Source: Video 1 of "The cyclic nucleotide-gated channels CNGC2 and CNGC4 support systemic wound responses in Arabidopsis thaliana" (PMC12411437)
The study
The authors wound a leaf or the main root of Arabidopsis plants by crushing with tweezers, and test whether members of the CNGC ion channel family take part in responses elsewhere in the plant. They measure defense gene expression and image calcium in wild type and in channel mutants.

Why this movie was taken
It is the wild-type (Col-0) reference for leaf wounding. One leaf is crushed with tweezers; which leaf is not marked in the frames supplied. The whole plant, about 2 weeks old and grown on gel medium, expresses the calcium sensor GCaMP3 throughout (green, brighter when calcium rises; colour bar at top right). Single panel, fluorescence stereo zoom microscope, rosette leaves and some roots in view. One image every 2 s; printed clock 00:00 to 05:08 (min:s); playback 14X speed. The methods say recording starts 1 min before wounding, but the wounding time on this clock is not stated. Scale bar 1000 µm.

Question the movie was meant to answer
Does calcium change in the plant after one leaf is wounded, and if so when and in which parts?

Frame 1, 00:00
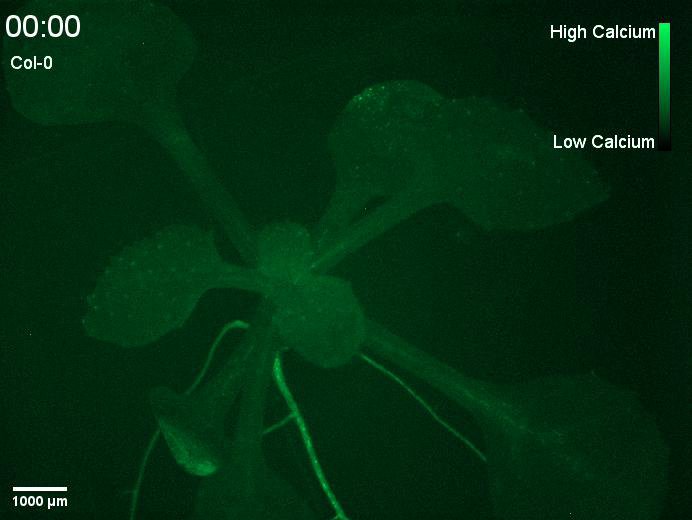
This Arabidopsis rosette is a set of leaves plumbed together: each blade drains through a midvein and petiole into the short central stem, where vascular strands meet those of younger leaves and the roots. Living cells hold cytosolic calcium near 100 nM while the wall, vacuole and ER store far more, so opening channels briefly lets calcium rush in, and pumps and exchangers then restore rest. In other Arabidopsis work, crushing a leaf releases glutamate and disturbs vascular pressure; glutamate receptor-like channels then help carry calcium and electrical signals through veins to distant leaves, where jasmonate defences switch on. The study asks whether CNGCs also contribute, and this wild-type plant sets the reference.

The plant appears to be at rest. GCaMP3 is dim and fairly even across blades, petioles and the young central leaves, with no vein network lit and no leaf visibly crushed, consistent with recording starting before wounding. The roots are brighter, as is the edge of a small folded leaf near them, and one upper leaf has a speckled margin. A single frame cannot separate raised calcium there from stronger sensor expression, tissue thickness or, in roots, the lack of chlorophyll, so only change from this baseline will be informative.

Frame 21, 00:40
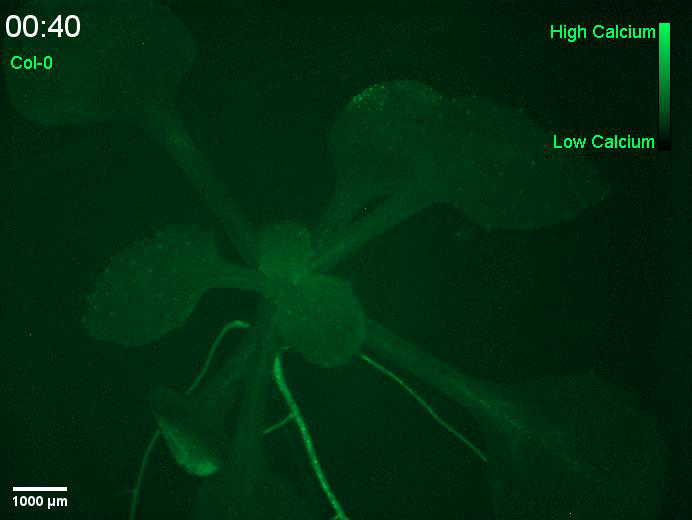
The plant holds its resting state through these 40 s: GCaMP3 stays dim in the blades, petioles and young central leaves, and no vein lights up or passes a front toward the centre. No leaf shifts or collapses either, so there is no sign that the tweezers have struck, which fits the minute of recording planned before wounding. Rest here is probably an active balance, with calcium pumps and exchangers clearing the small leak into the cytosol.

The roots and the folded leaf's edge stay brighter at a nearly constant level. That argues against a passing calcium wave in them and favours a standing difference such as sensor amount, tissue geometry or low chlorophyll, though a sustained higher calcium level is not excluded. The blades dim very slightly and evenly while the roots do not, perhaps as a small light-driven response or chlorophyll-linked glow settles after imaging began. No burst or front accompanies this, so a later wound-induced rise should be easy to recognise.

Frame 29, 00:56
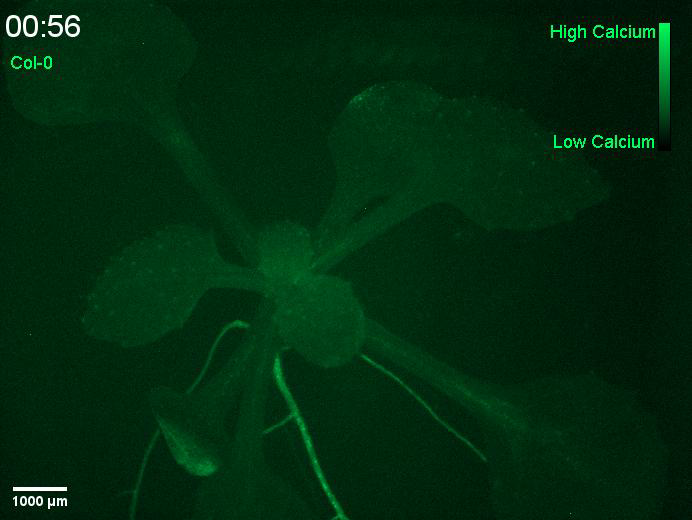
The plant is still at rest up to 00:56. GCaMP3 stays dim in the blades, petioles and young central leaves, with no vein lighting up and no calcium front leaving any leaf. The roots and folded leaf edge keep their standing brightness, so nothing yet suggests that a wound signal is moving through the vasculature.

The one difference at 00:56 is a faint striped band beyond the edge of the speckled-margin leaf, most likely the ridged jaws of the tweezers coming in above the focal plane. They do not yet grip any leaf. The bright points on that margin hold almost unchanged, dimming by only about 2% as the edge shifts by roughly 10 µm, so a small tilt or shading explains them better than calcium pumps lowering the signal. No cell yet shows the rise expected when crushing breaks membranes and lets wall and vacuolar calcium into the cytosol, and the approach of the instrument has not set off a response by itself.

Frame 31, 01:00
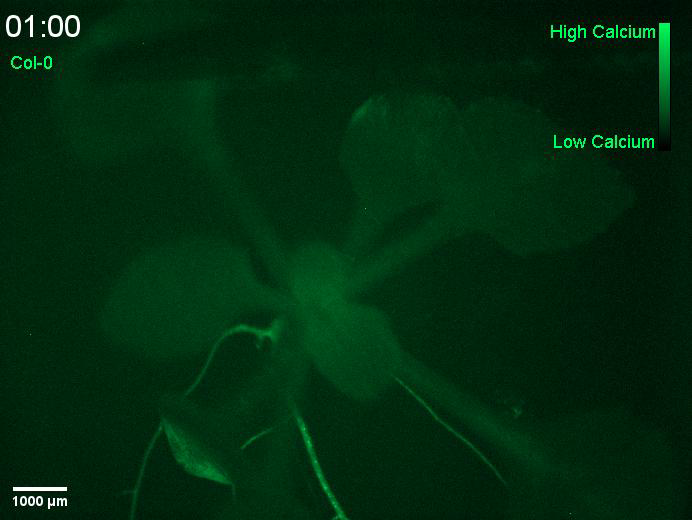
The rosette is now being mechanically loaded, and the wound is probably being made, but GCaMP3 shows no calcium wave yet. At 00:58 the ridged tweezers lie beside the upper-left leaf as the shoot goes out of focus. By 01:00 a dark band crosses that blade and the rosette has been pushed away from it, by about 0.5 mm at the centre and 0.7 mm in the leaves on the far side, while the lower roots stay anchored in the gel. The crushed leaf is therefore probably this one.

Crushing would burst cells, spilling glutamate and vacuolar contents into the wall space and upsetting xylem pressure, while bending could stretch membranes and open mechanosensitive channels. The pull between moving stem and fixed roots adds a second mechanical stimulus. None of these has produced a clear rise in the visible veins, petioles or centre, though defocus could hide a weak one and the tweezers hide the likely wound. The root stub newly seen beside the stem was uncovered by the shift.

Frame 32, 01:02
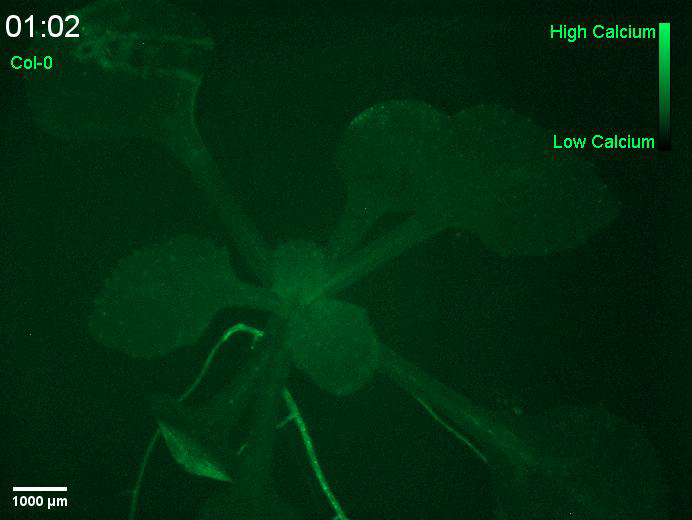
The upper-left leaf has now been crushed, confirming it as the target: the tweezers are gone, and its blade carries a ladder-like imprint of bright strips around dark patches, matching ridged jaws. GCaMP3 is brightest along these strips and down the blade margin toward the petiole. The likely cause is calcium entering damaged but surviving cells from the wall, through torn membranes and opened channels, perhaps with release from internal stores. Cells in the dark patches may have burst and lost their sensor, although folded or compressed tissue could also produce part of this pattern.

The rosette has refocused but sprung only partly back, resting about 0.3–0.5 mm from where it began, so its stem and petioles remain slightly displaced. The other blades and young central leaves are near resting brightness, and no clear front crosses the wounded petiole. Within about 2–4 s of the crush, then, the visible response is still confined to the wounded leaf. Bending the whole shoot did not by itself set off an obvious plant-wide calcium rise.

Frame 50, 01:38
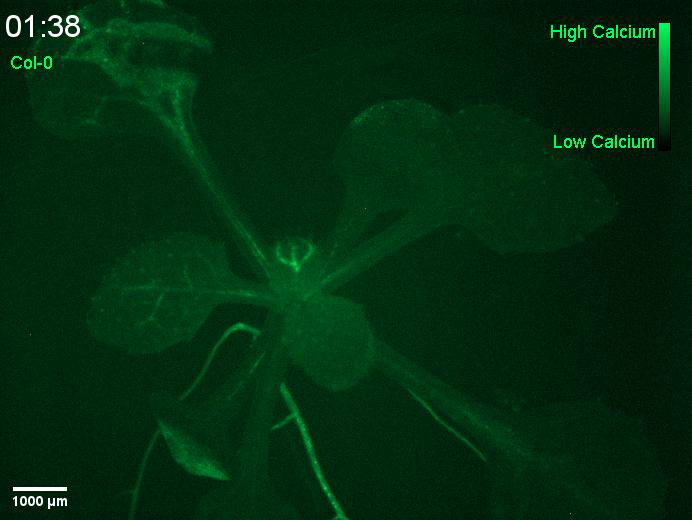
The wound signal has left the crushed leaf and is now entering selected leaves through their veins. GCaMP3 rises first in the veins at the wounded blade's base (01:06–01:08), then at the stem end of the petiole (01:12–01:14), while the crushed strips peak near 01:18 and a branched vein lights faintly in the blade's uncrushed half. The neighbouring left leaf follows, its petiole rising at 01:20–01:22, its midvein from base outward between 01:24 and 01:34, and its side veins by 01:38. A small young central leaf brightens faintly at 01:30, then sharply, its looped veins outlined at 01:38. Two other petioles, of the folded leaf and a large right leaf, begin to brighten near the stem at about 01:32, and the main root and a finer root rise by a few percent.

The front covers about 3.4 mm in 8 s, roughly 0.4 mm/s. Glutamate diffusing alone would need over an hour. In other Arabidopsis work, vascular calcium waves at 0.1–0.5 mm/s match bulk flow of a chemical messenger [PMC9586480]; a self-renewing electrical signal could also contribute. Receiving leaves probably share more direct vascular strands with the wounded one, as leaf-to-leaf herbivory responses do [PMC4399992]. Which channels open cannot be told from wild type alone.

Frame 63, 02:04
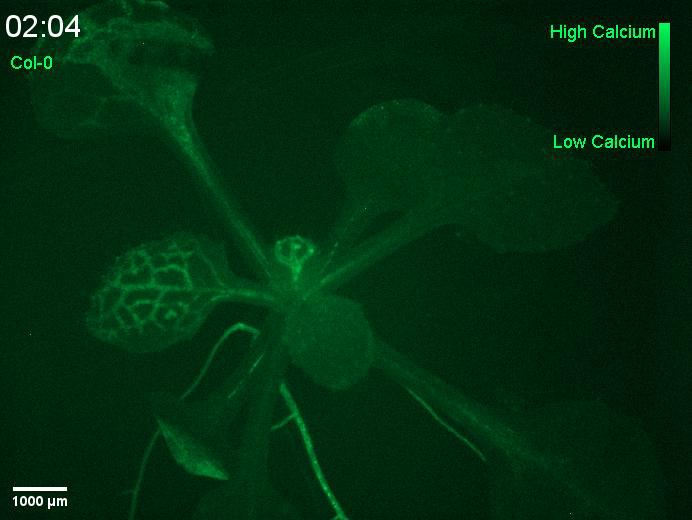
The wound signal is now spreading through the finer veins of the neighbouring left leaf. GCaMP3 rises outward from the midvein: side veins branch by 01:46, closed loops form by 01:52, and the net nears the margin by 02:00–02:04. The last half millimetre takes about 20 s, roughly ten times slower than travel along the wounded petiole, perhaps because pressure or solutes dissipate as the path branches, or because each cell must reach its own threshold. The veins thicken by 02:04, suggesting that calcium is rising in cells bordering them, but most mesophyll inside the loops stays dim.

The small young leaf's loops peak around 01:50 and then weaken, so pumps and exchangers are probably overtaking calcium entry there, while its base toward the stem is only now peaking. In the wounded leaf, sharp vein signal gives way to a diffuse glow at the blade base and petiole.

Other leaves are reached too, but more weakly. The large right leaf's petiole peaks near the stem at about 01:56 and starts to fade, the folded leaf's petiole carries a clear streak that lengthens outward, and a fainter one appears in the rounded upper leaf's petiole. The main root brightens slightly in separate beads and a finer root along its length, perhaps a weak vascular response or a delayed effect of the tug. The large right blades show none.

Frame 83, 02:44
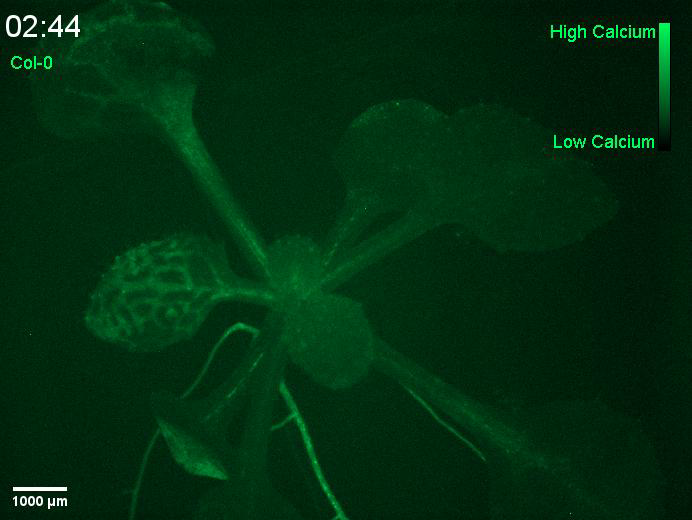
Calcium is now leaving the vein phase and appearing in tissue beside the veins. In the neighbouring left leaf, the veins peak by about 02:16 and have lost roughly a quarter of their rise by 02:44, while they broaden and blur, the loop centres gain a little, and the outer margin turns diffusely bright. In the wounded leaf the blade fades, while the glow widens across the petiole and strengthens toward the stem. In other Arabidopsis work a slow wave moves from veins into surrounding tissue and persists when plasmodesmata are closed, which favours amino acids diffusing through the wall space over a relay through joined cytoplasm [PMC9586480]; this movie fits but does not test that.

The small young leaf recovers fastest. Its looped veins lose half their rise within about 20 s of peaking and are gone by about 02:24, leaving a short line at its base and a blade only slightly brighter than before the wave.

The folded leaf's petiole streak extends outward by about a millimetre, confirming a vascular response there. The large right leaf's petiole has nearly recovered, the rounded upper leaf's streak creeps toward its blade, and the finer root's small rise peaks near 02:24. The large right blades still show no clear change.

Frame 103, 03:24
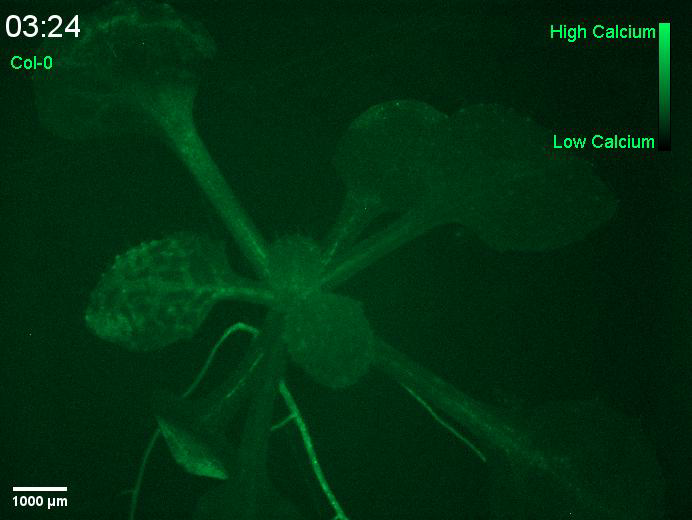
The neighbouring left leaf is now recovering along its veins while its edge is still responding. GCaMP3 fades gradually in the side veins and closed loops, which by 03:24 keep about half of their peak rise, so the sharp net of 02:44 is faint and blurred, while the midvein and petiole stay brighter. The outer tip keeps rising throughout this interval, by nearly half again, and the upper margin rises slightly. One leaf thus holds cells in opposite phases: veins where removal has overtaken entry, and edge cells where entry still wins, perhaps because wound solutes arrive late or collect at the vein endings. GCaMP3 itself releases calcium in well under a second in other work [PMC4630588], so the slow vein fade probably reflects lingering entry balanced against pumps and exchangers. Most loop centres never matched the veins, so the mesophyll response remains weak.

In the wounded leaf, the blade dims further but the petiole reaches its broadest glow at about 03:14, brightest near the stem, suggesting a sustained response outside the vein. The rounded upper leaf's streak now reaches its blade base without lighting a vein network, while the folded leaf's streak begins to fade. The finer root is returning toward rest.

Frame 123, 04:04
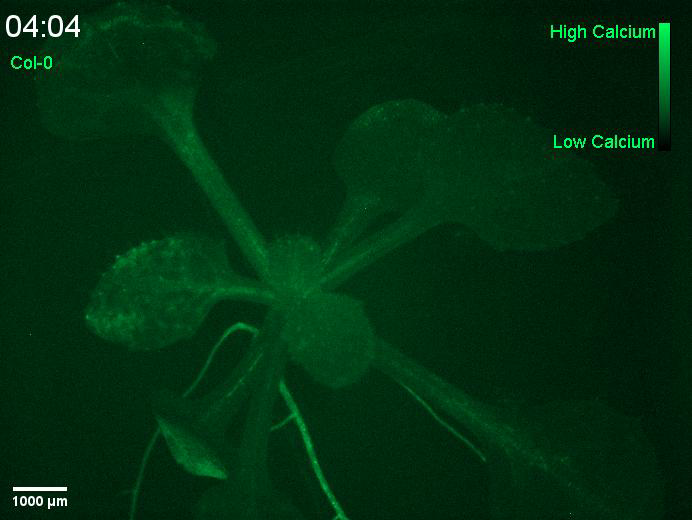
The neighbouring left leaf continues to recover along its veins, and calcium is now falling in its main vein too. GCaMP3 loses most of the remaining side-vein net by about 03:50. The midvein then dims until it barely stands out in the outer blade at 04:04, while its petiole keeps a weaker line. About three minutes after the crush, the clearest signal in this blade lies in speckled patches at the tip and along the upper margin, more like separate cells or small groups than veins. The tip levels off at about 03:55, but the upper-margin patches are still gaining. Calcium entry is therefore probably still exceeding removal there, perhaps because xylem-borne solutes collect where veins end. Fixed bright sensor expression or surface structures cannot explain a slow rise, although they could add to the speckle.

The wounded petiole stays bright, losing only about a tenth of its peak rise, so its sustained response has barely begun to wind down. The small young leaf brightens slowly and evenly without its veins lighting, perhaps a late weak response in other cells, though a slight change of leaf angle could look the same. The finer root is back near rest. No new leaf blade has joined, so the strong distant response remains limited to the two leaves reached early.

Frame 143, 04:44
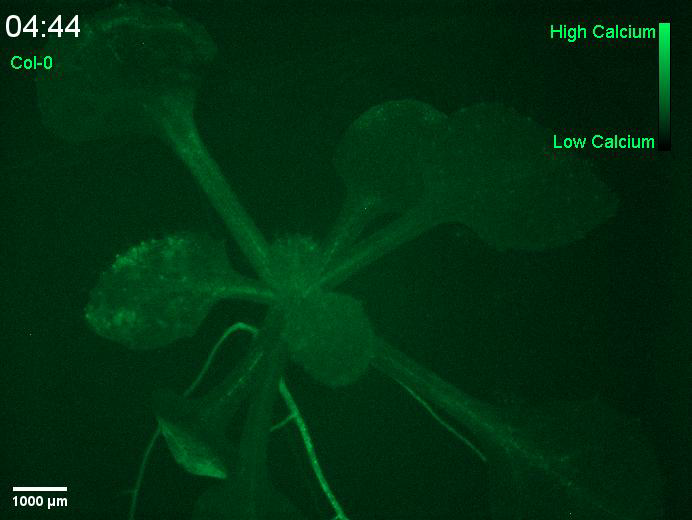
The plant is in a slow tail of recovery, but not every cell is recovering. In the neighbouring left leaf, GCaMP3 falls a little further along the veins and the midvein is now almost lost beyond the blade base, while the petiole keeps a weaker line. The patches at the tip and along the upper margin stay in the same places. The tip dims slightly, but the upper-margin group brightens by about a tenth and is at its highest so far at 04:44, more than three and a half minutes after the crush.

Cells within one leaf are therefore at different stages of one response. A fixed pattern that neither spreads nor moves argues against a travelling front and fits local, prolonged calcium entry, possibly where xylem endings deliver wound solutes. Progressive failure of calcium removal in those cells could look the same.

The wounded petiole fades only slightly. The small young leaf continues its slow, even brightening, still far below its first vein response and with no vein outlined. No new leaf responds strongly and the main root is nearly level, so there is no sign of a second travelling wave.

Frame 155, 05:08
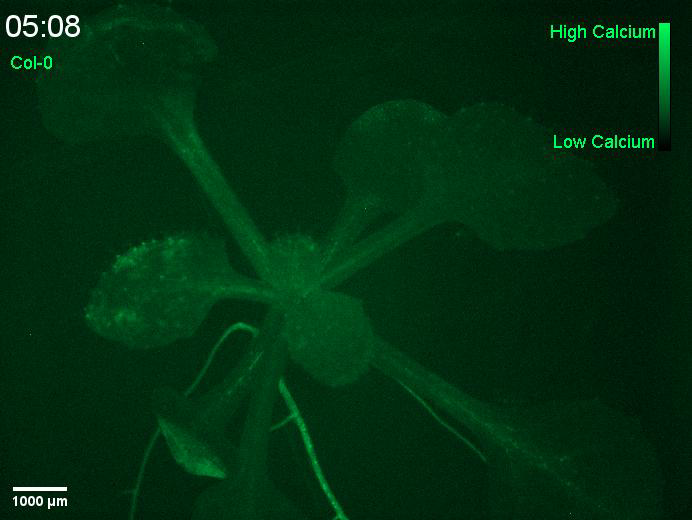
The plant ends the movie still returning slowly to rest, about four minutes after the crush. In the neighbouring left leaf, GCaMP3 falls at the tip and along the petiole, and the upper-margin patches, which had been gaining, now weaken a little too without moving. Their decline fits calcium entry that is winding down more than fixed bright expression, though residual damage in some cells remains possible. The main root stays level, so bleaching alone is an unlikely cause. The left leaf's veins keep about a quarter of their peak rise. The wounded petiole is slower still, retaining roughly two thirds of its rise as a broad glow, so the tissue that carried the signal out is among the last to recover. No new leaf responds.

This wild-type plant therefore gives a graded, selective answer: calcium rose in the wounded leaf within seconds, then strongly in one neighbour and one young leaf within 20–35 s, veins first. Several other petioles and some roots responded weakly, and the large right blades showed no clear change. Incomplete recovery suggests that clearing the signal takes far longer than spreading it. Whether CNGCs carry any of this entry needs the mutants, compared for arrival time, reach and recovery.

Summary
Arabidopsis leaves share vascular strands through the short stem, so a wound in one leaf can be sensed in others. Cells keep cytosolic calcium low; opening channels lets it rise, and pumps and exchangers then restore rest. In other work, glutamate, xylem flow and glutamate receptor-like channels help carry wound signals.

Here the plant rested until the upper-left leaf was crushed at about 00:58–01:00. GCaMP3 was bright in that blade by 01:02, and the signal crossed its petiole between 01:06 and 01:14, at roughly 0.4 mm/s, within the range of vascular waves explained by bulk flow [PMC9586480]. The neighbouring left leaf lit from petiole (01:20) to midvein (01:24–01:34) to finer veins (02:04). A small young leaf lit at 01:30–01:38 and lost its vein signal by about 02:24. Calcium then appeared more diffusely around veins and in the wounded petiole. The left leaf's veins faded through 03:24–04:44, while patches at its upper margin kept rising until about 04:44. At 05:08 the wounded petiole still held roughly two thirds of its rise. Recovery was therefore much slower than spread.

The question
Yes, calcium changed after wounding. It rose locally within 2–4 s (01:02), at the stem end of the wounded petiole within 16 s (01:14), and in two distant leaves within about 20–35 s (01:20–01:34). The veins responded first, and 02:04 shows the clearest distant response. Weaker rises began in the petioles of the folded leaf and a large right leaf at about 01:32, then in the rounded upper leaf's petiole, without lighting their blades. The main root brightened slightly in beads and a finer root by about 15%, peaking near 02:24. The large right blades showed no clear change.

The movie answers when and where clearly for the strong responses, but only partly for the weak ones. It shows one plant without calibration, the tweezers hid the moment of crushing, and the wound also tugged the shoot against its roots, so weak root signals need not come from the leaf. Wild type alone cannot show whether CNGCs contribute.

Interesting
First, the signal entered several petioles but filled the veins of only two leaves. This probably reflects direct vascular connections, with leaf age or sensor level as alternatives. I am fairly sure of the pattern and moderately sure of the cause. Number the leaves, wound different ones, and trace xylem dye in the same plants.

Second, patches at the left leaf's tip and upper margin were still gaining while its veins faded, the tip until about 03:55 and the margin until 04:44. Wound solutes may collect where veins end, perhaps near hydathodes, the water pores. I am sure of the timing, but my confidence in the cause is low. Identify the cells by confocal imaging, and compare with a ratiometric sensor and an apoplastic glutamate sensor.

Third, the young leaf lost half its vein rise about 20 s after its peak, whereas the older leaf's veins took about 70 s. Young cells may clear calcium faster or receive a shorter stimulus. The timing difference is clear in this plant, but the cause is uncertain. Apply equal glutamate doses to leaves of different ages, and repeat in calcium-pump mutants.

